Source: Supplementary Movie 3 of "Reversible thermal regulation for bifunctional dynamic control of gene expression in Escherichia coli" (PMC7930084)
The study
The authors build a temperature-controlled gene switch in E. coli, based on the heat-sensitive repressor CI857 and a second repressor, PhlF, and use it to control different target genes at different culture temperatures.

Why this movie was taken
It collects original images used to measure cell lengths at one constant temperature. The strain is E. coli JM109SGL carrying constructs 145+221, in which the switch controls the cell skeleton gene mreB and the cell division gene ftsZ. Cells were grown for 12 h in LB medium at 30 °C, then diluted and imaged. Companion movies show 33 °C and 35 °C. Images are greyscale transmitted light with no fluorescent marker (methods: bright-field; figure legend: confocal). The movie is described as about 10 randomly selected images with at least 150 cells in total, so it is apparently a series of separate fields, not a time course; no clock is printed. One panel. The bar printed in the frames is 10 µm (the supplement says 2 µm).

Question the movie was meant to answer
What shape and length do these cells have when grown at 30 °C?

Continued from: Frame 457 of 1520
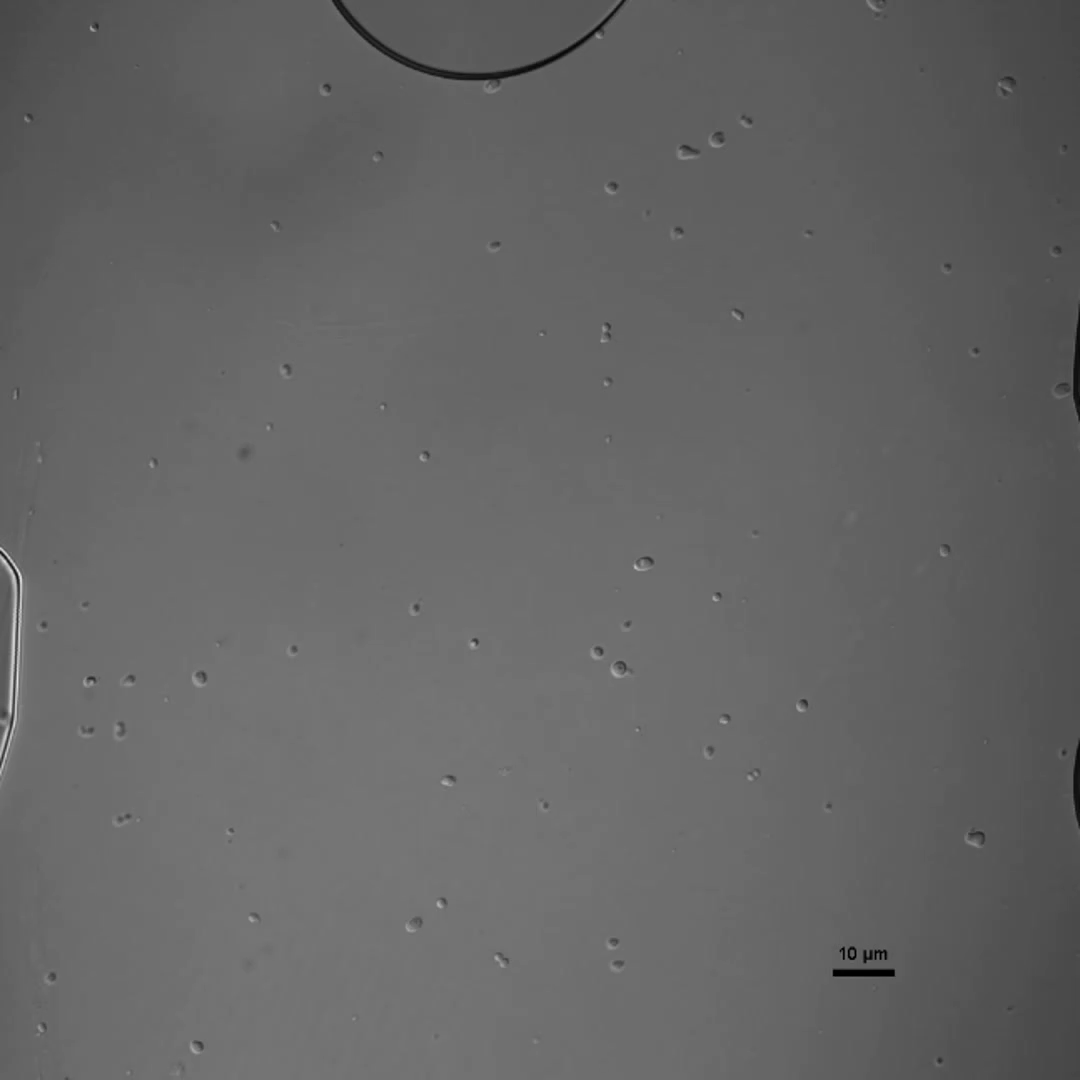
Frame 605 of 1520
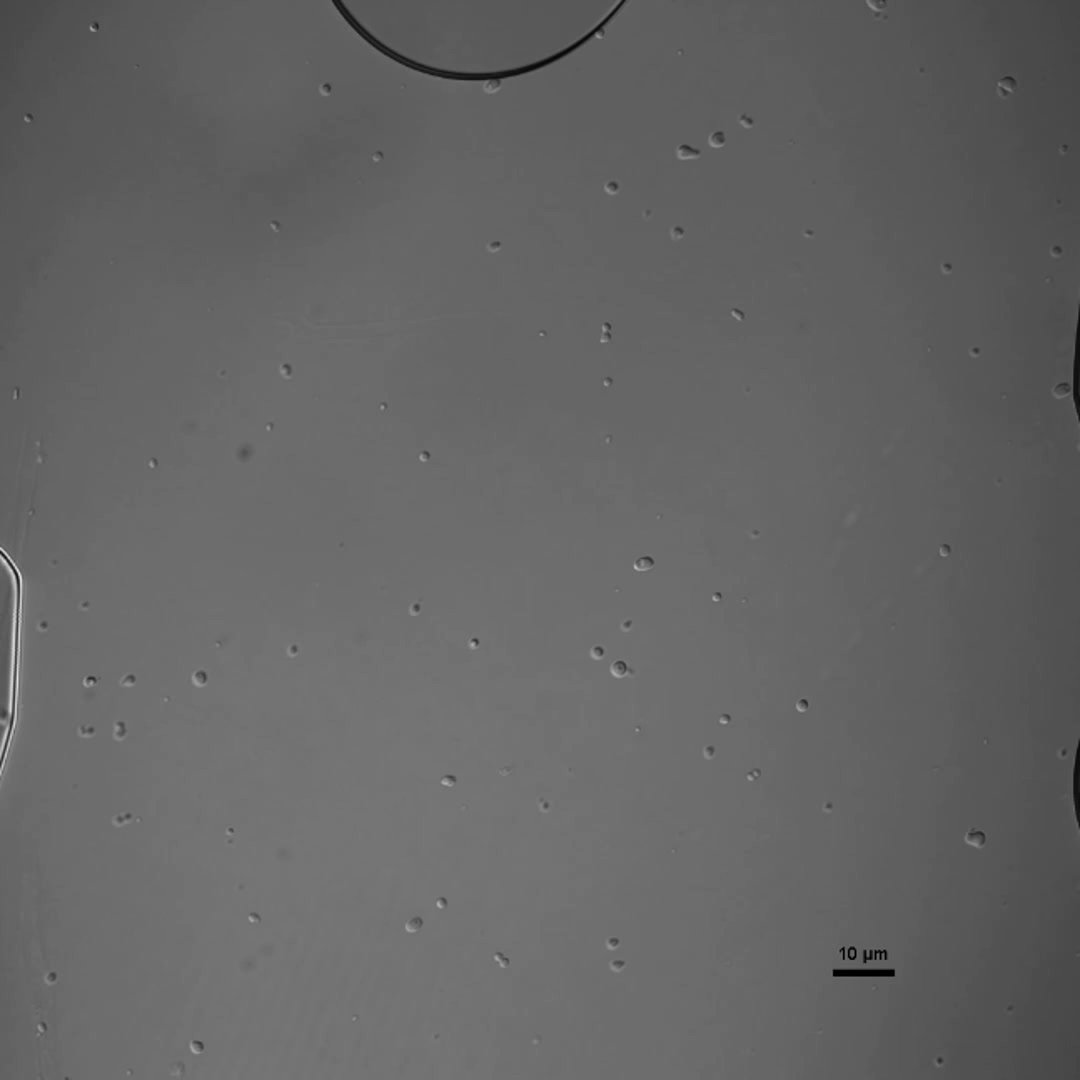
The cells did not visibly change: every sphere, oval and doublet keeps its outline and place, because this is the same field held as a still. The doublets and the septum-like line therefore say nothing about whether division is stalled.

The settled image does show how much cell size varies. One sphere is about 2.5–3 µm across, while a nearby doublet has two near-equal lobes of only about 1–1.2 µm, so volumes probably differ more than tenfold. Length alone would hide this, since a 2.8 µm sphere holds several times the volume of a normal rod of that length. Loss of width control and uneven division could both contribute.

That sphere also shows an inner ring, and a broad oval has a distinct central spot. In other *E. coli* work, cells that lose MreB make internal membrane vesicles, and extra FtsZ helps such spheres keep dividing. Vesicles are possible here, but focus effects can also produce rings.

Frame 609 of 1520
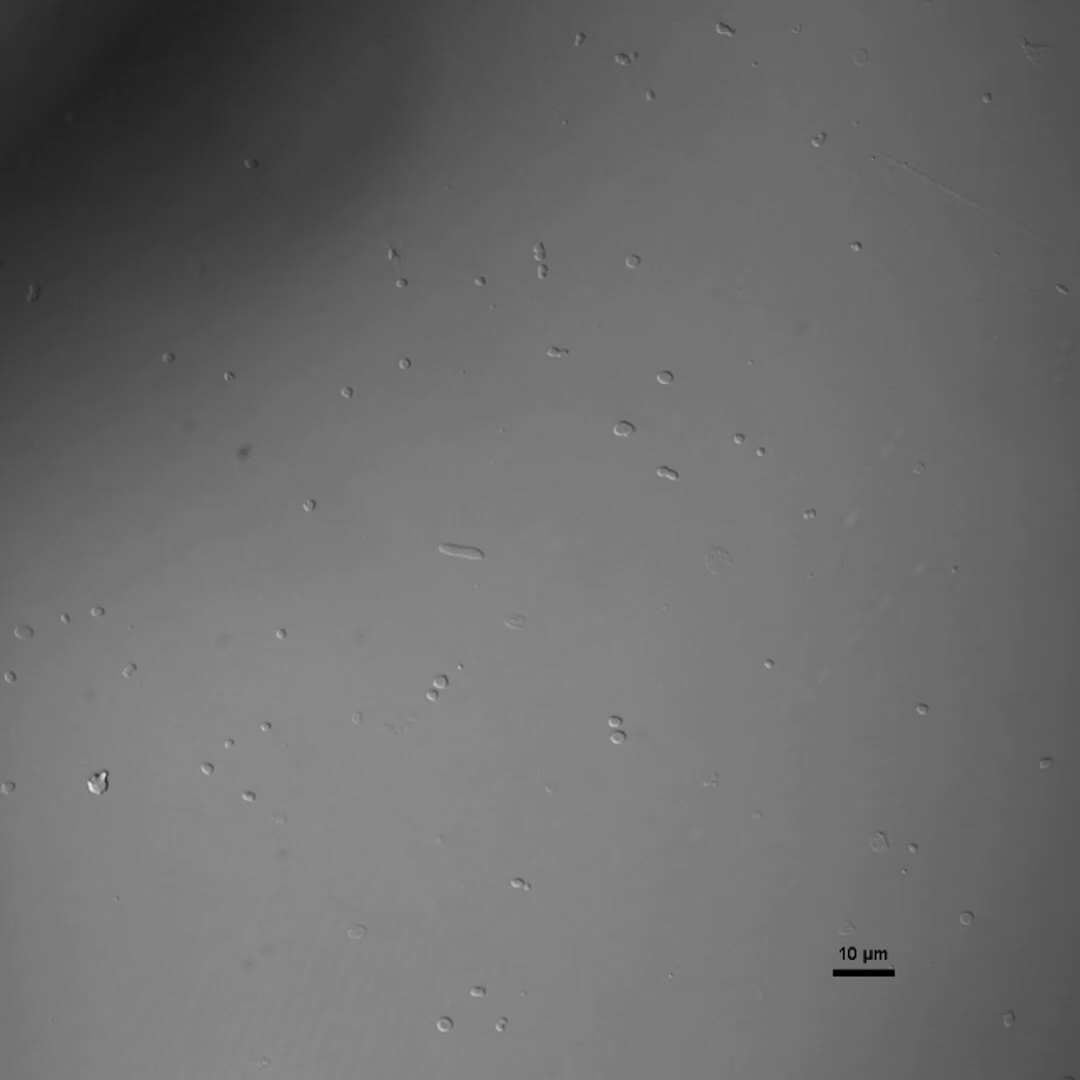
The 30 °C population stays mostly short and round in a new field: nearly all cells are spheres or ovals about 1.5–3 µm across. No single cell was followed from one shape to another.

One clear exception is a smooth, nearly straight rod about 7–7.5 µm long and close to 2 µm wide, with no visible waist. This cell kept a long axis but has not divided at its middle, so it probably had more MreB activity, less FtsZ activity, or both. Cell-to-cell differences in the switch, or loss of a construct, could explain it. Unlike the uncertain pale thread, it is convincingly a cell, so the 30 °C length distribution does have a long tail.

Elsewhere, short doublets and a row of about four lobes, roughly 6 µm long, suggest that division continues while daughters separate late, though chance alignment is possible. Several pale, grainy bodies 3–5 µm wide recur and could be lysed cells, but no lysis is seen happening.

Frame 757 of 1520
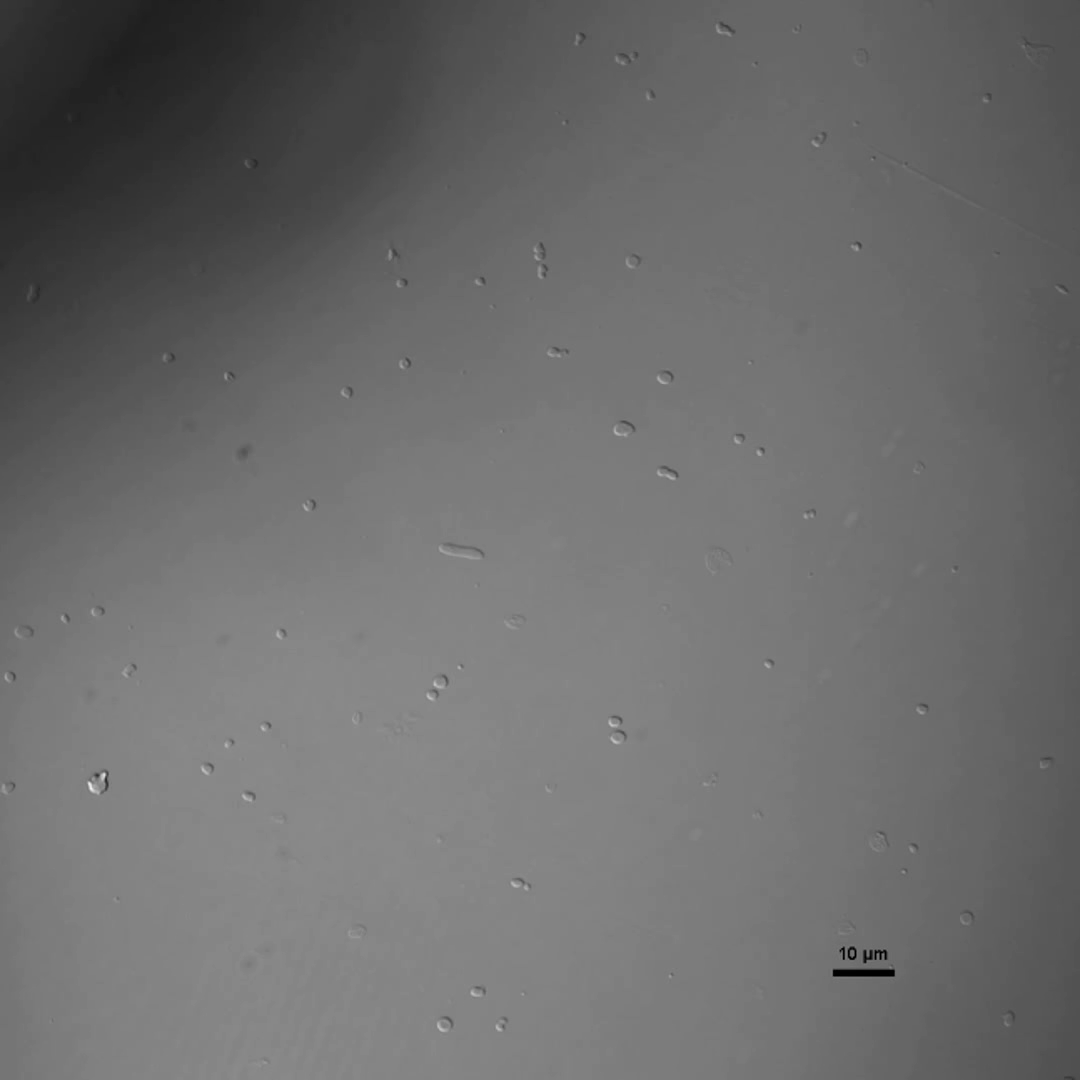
The cells did not visibly change: the long rod, the doublets and the pale bodies all keep their outlines and places. This is the same field held as a still, so the undivided rod cannot be called arrested, and the pale bodies cannot be seen lysing.

The rod's width does qualify my last note. At nearly 2 µm it is about as wide as many of the round cells and wider than a normal *E. coli* rod, although edge contrast may exaggerate this. The cell therefore probably kept a long axis without regaining full width control, which suggests partial MreB activity combined with weak or delayed division, rather than a simple escape from the switch.

The four-lobed row looks like two doublets end to end, as expected if daughters divided again along the same axis before separating. Such cells probably still have enough polarity to place FtsZ rings in parallel, though chance alignment remains possible.

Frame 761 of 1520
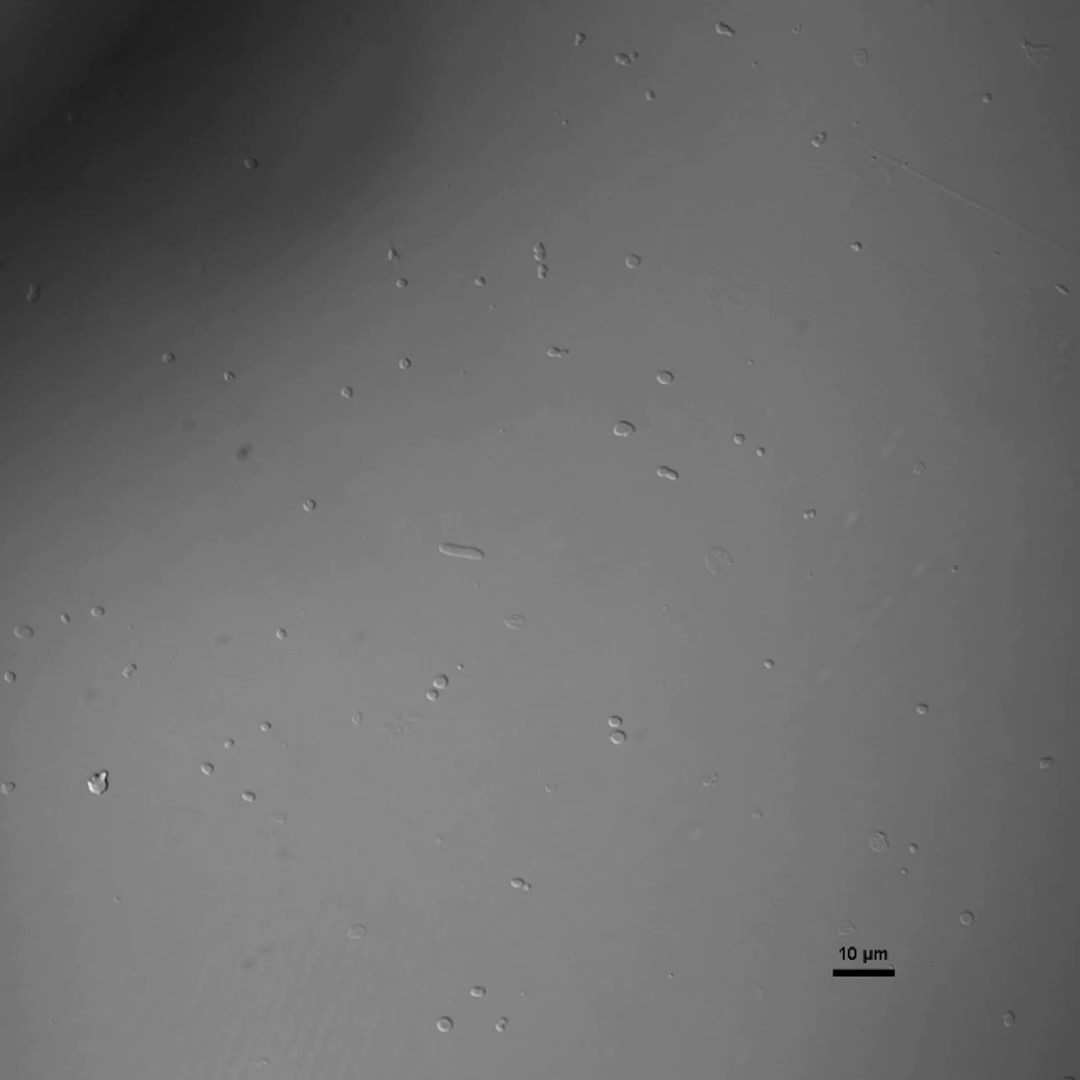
The cells did not visibly change: the long rod, the doublets and even the smallest bodies keep their outlines and places. This is still the same field held as a still, so it adds no new cells to the 30 °C length distribution and no information on growth, division or lysis.

The population balance is worth stating. The 7 µm rod is one cell among roughly 50 distinct ones, so about 2% here escape the short form. A rare outlier like this fits cell-to-cell variation or loss of a construct better than a weak 30 °C setting shared by all cells.

One pair of near-equal round cells, each about 2–2.5 µm across, touches at a single point. They could be daughters that have just completed an even division, as expected if FtsZ still closes the septum in rounded cells, but two separate cells resting together would look the same.

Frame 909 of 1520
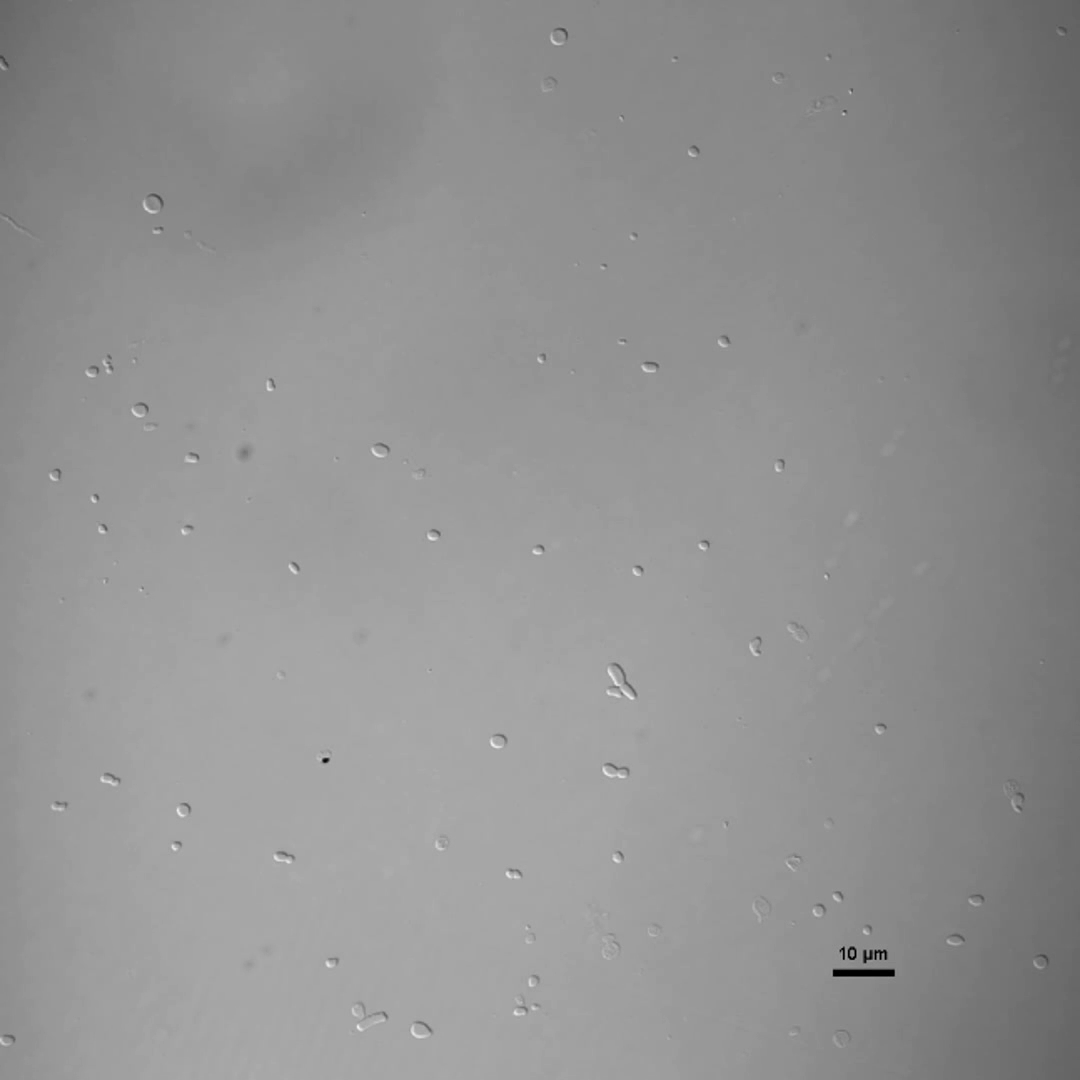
The 30 °C population keeps its short, rounded form in a new field of different cells: most are spheres or ovals about 1.3–2.5 µm across. The largest sphere reaches about 3.3 µm, again suggesting poor width control, probably from low MreB.

Several doublets 2.5–4 µm long have clear waists, including one with unequal lobes, so FtsZ probably still constricts these cells, not always at the middle. The notable structure is a Y-shaped group about 6.5 µm long, with a stout arm meeting a second arm and a shorter one. It could be a branched cell, or daughters that divided in different planes, as MreB-depleted spheres do in other *E. coli* work; touching cells could look similar. A straight rod of about 5 µm beside a round cell shows that shape still varies.

Two thin, wavy pale threads less than 1 µm wide lie among the cells. They lack the smooth parallel walls of the earlier curved tube, so debris is likelier than filamentous bacteria, and they say little about whether that tube was a cell. Some blurred pale spots persist across fields and are optical, but the sharper grainy bodies are not.

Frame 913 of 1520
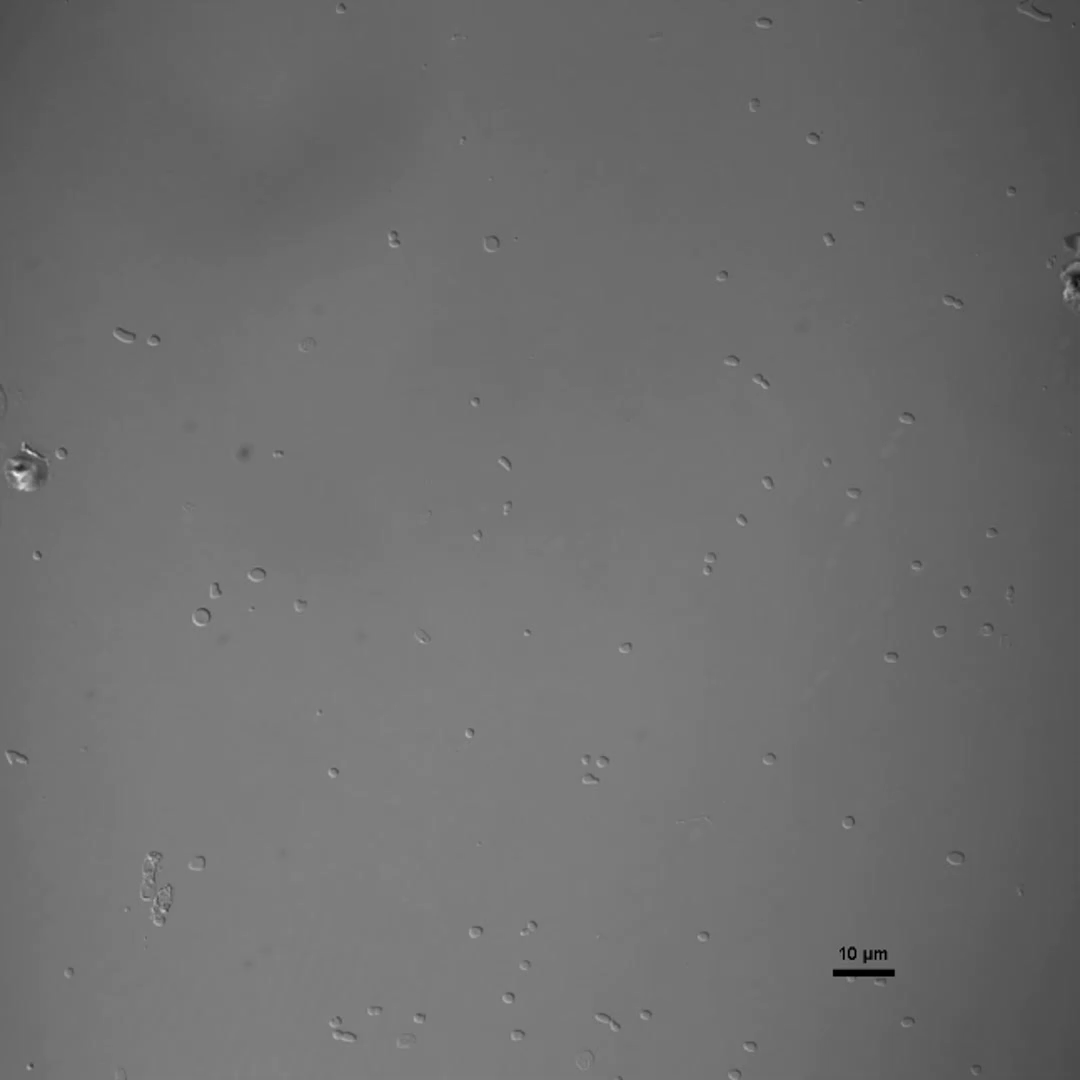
The 30 °C population repeats its short, rounded form in another field of different cells, so no individual cell changed shape. Most are spheres or ovals about 1.5-2.2 µm across, and one sphere reaches about 3 µm. A few rods of about 3.5-5 µm appear, one slightly curved, and a curved rod of about 6 µm lies at the edge of the field, so partial MreB activity in a minority of cells still fits.

New evidence for how these cells divide comes from one small cell that looks heart-shaped, indented on one side only. In other *E. coli* work, spherical cells lacking their own MreB but kept alive by a chlamydial MreB divided by a one-sided notch that deepened until the cell split (PMC7029139). That could apply here, although two touching cells or uneven edge contrast could mimic it. Doublets about 2.5-4 µm long, with clear waists, suggest that many cells still constrict fully.

A grainy clump about 12 µm long contains several rounded outlines, probably collapsed or lysed cells stuck together, though lysis itself is not seen.

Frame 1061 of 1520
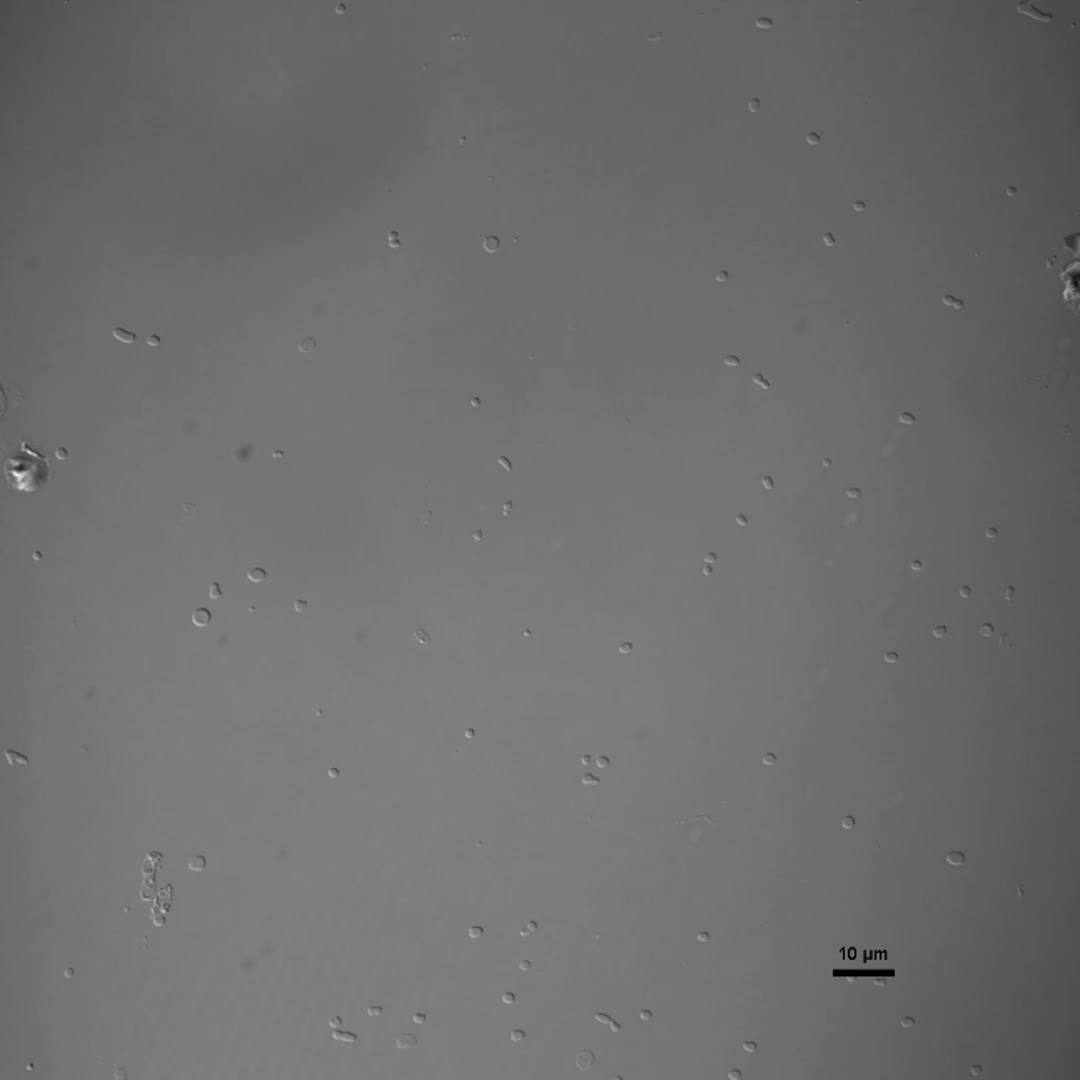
The cells did not visibly change: every sphere, oval, doublet and grainy clump keeps its outline and place, because this is the same field held as a still. The heart-shaped cell's notch stays as it was, so whether it is an advancing one-sided constriction remains untested.

The ovals deserve a more careful reading. Two of the larger cells are about 3 µm long and 2.3 µm wide, only about 1.3 times longer than wide. I earlier took slight ovals as a sign of residual MreB, but that is weak evidence: in other *E. coli* work, spherical cells without MreB also become ellipsoidal as they prepare to divide. The few straight-sided rods support partial MreB activity better.

A small group below the middle holds two separate round cells and a lobed one, not in a line. They could be sisters from divisions in different planes, but chance settling would look the same.

